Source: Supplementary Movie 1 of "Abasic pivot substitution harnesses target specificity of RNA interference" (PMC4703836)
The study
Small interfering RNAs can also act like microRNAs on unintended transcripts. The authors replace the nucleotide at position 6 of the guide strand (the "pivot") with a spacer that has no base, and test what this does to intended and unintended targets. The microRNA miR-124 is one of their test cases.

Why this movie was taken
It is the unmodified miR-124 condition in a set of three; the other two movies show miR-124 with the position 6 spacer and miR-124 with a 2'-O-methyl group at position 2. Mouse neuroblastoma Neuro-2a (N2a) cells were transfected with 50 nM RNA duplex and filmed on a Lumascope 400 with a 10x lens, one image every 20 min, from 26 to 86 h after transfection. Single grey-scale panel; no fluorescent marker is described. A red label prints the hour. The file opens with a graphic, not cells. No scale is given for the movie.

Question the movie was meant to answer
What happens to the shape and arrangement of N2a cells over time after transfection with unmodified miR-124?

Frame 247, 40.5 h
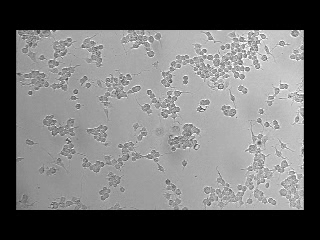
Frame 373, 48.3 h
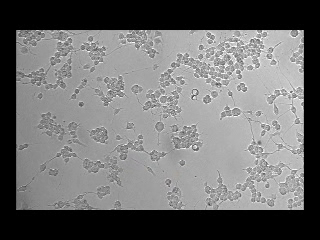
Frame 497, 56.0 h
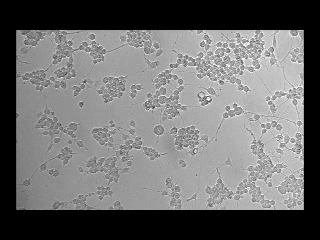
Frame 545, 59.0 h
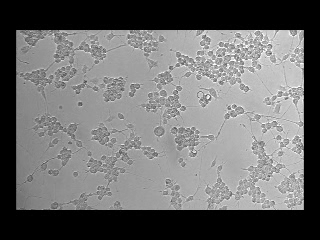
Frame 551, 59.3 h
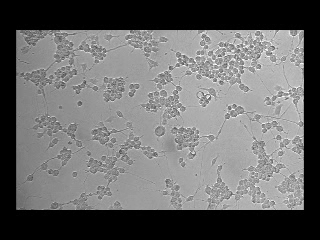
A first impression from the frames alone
An immobile, compact dark cell stays put for tens of hours, then becomes an anchor for neurites and a destination for a migrating cell. Near label 38 h a cell here carries thin processes. From about 41 h a round, increasingly dark cell sits at nearly the same place to the end, with no evident division. From about 68.8 h a straight fine process joins it to a cell at the rim of the neighbouring clump. By 82.5-86 h further processes converge on it and a teardrop-shaped cell lies beside it on that line. A cell that looks arrested or dead thus becomes a network node. It may be a live, long-arrested cell that attracts or sends neurites, or an inert adhesive post that growth cones catch and hold (inference).

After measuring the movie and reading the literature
Quiet round cell drawn along a neurite
One round, dark cell that had barely moved for about 25 hours jumped as a thin process from a neighbour reached it and later travelled along that process toward the neighbour, but other linked dark cells in the same movie stayed put, so contact alone does not explain the movement.

When miR-124 turns Neuro-2a cells neuron-like, the field becomes clumps joined by thin straight processes. The first reader picked one lone dark cell and read it as an immobile object that becomes an anchor and draws in a migrating cell. Tracking confirms the long quiet period and the later links, but the cell does not stay put, and it does most of the approaching itself.

One individual is followed throughout. It has thin processes at 31-35 h, rounds up at about 36 h, and stays still without dividing until about 61 h; no one-hour step exceeds 2.3 px. Hours are corrected for the title card. It does not darken progressively.

At 60-61 h a process grows from a rim cell of the lower-right clump, with clear ground still before the dark body. Within the next hour the body jumps 6.2 px onto the line between that cell and the upper-left clump. Drift and neighbours do not account for this. The gap to the rim cell then holds at about 25 px for four hours, and closes in steps to 7.5 px. The body supplies 14.3 px of that and the teardrop cell 3.7 px.

Is this general? No. Among six isolated dark bodies held by an automatic tracker, three travel along neurites (focal, L, R), and only the focal one shows quiet, then contact, then travel. Two others, A and C, have processes running to them and shift 1.0 px in 36 h and 12 h; B barely moves. Contact alone is not enough. The 2'-O-methyl movie has one weaker parallel in which cells also come to the body; the spacer movie has few long neurites and no case.

My best account, for this one cell, is a loosely attached body moved by neurite tension (about 60%). The main rival is a live cell pulling itself along on fine regrown processes (about 27%); stepwise travel with pauses fits that too. Force, adhesion and death are untested and cannot be tested here, and the first jump, up and to the right, is not explained by the lower thread alone. The reader's fixed node is excluded for the focal cell but would describe body A.

The source paper shows only neurite outgrowth and clusters in the material read. Dragging of corpses by astrocyte processes (PMC3312890) and tension-driven clustering (PMC3904852) are known. What is left is one well-tracked example in N2a cells.

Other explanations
1. Live cell that regrows fine processes and moves its own soma along them (about 27%). For: it had processes at 31-35 h, does not fragment, and moves in steps with pauses, as migrating somata can (established knowledge). Against: no process visible on it for about 25 h, the linking process starts from the rim cell, the body stays round and equally dark while moving.
2. Fixed adhesive post holding neurites, the reader's idea. For the focal cell (about 5%): excluded as a fixed anchor after 62 h because it moves about 2.5-3 diameters. For body A it fits better: a dark round body with processes meeting it that shifts 1.0 px in 36 h; its viability is unknown.
3. Attraction of neurites by the body (about 5%). One case, processes form all over the field, and aimed versus chance contacts were not counted.
4. Drift, bump or video artefact (below 2%): against it, checks.
5. Threads only pass near it: its offset drops to about 1 px and it then stays near the line, but passing beneath cannot be told from adhesion.
6. Clearance of a dead cell: no engulfment by 86 h, no death marker; not testable.

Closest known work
Nearest, opened: PMC3312890 (passages), mouse neural stem cell-derived cultures. Astrocyte processes adhere to dead cells and drag them to the cell body; a corpse is also shown first attached to a neuron's axon and then meeting its soma, and 21 of 26 neurons touching corpses died. Same: a process takes hold of a rounded body which ends up near the soma. Differs: astrocytes did the dragging, corpses were free-floating after injury; here the body is of unknown viability and the partner N2a cell is still present at the end.
Opened: PMC3904852 (passages), locust ganglion cultures. Neurite tension moves neurons into clusters when it exceeds substrate adhesion. Same: straight threads between clumps, a cell moving along one toward a cluster. It also allows for A and C, if adhesion wins. Differs: insect neurons, daily images, no quiescent cell followed.
Not opened: PMC2717249 (Anava 2009), unavailable.
Left as new: one tracked N2a example of a long-quiet cell that moves on contact. No title or abstract opening in the N2a searches matched it.

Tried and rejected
A first centroid tracker was noisy and was replaced by blob-peak tracking, checked by overlays and an automatic tracker. Whole-field registration could lock onto fixed pattern, so 184 blobs served as a second control. A general claim that linked dark bodies are reeled in was dropped after a check: only 3 of 6 travel and linked A and C do not. The lower-left lone cell was rejected as an example because it changes shape and roams by itself. R's track jitters by 2-3 px. No p-value is given for contact and jump coinciding: it is one event chosen after viewing. The tracker samples bodies that are dark and isolated for 12 h or more, so the 6 are not a complete census.

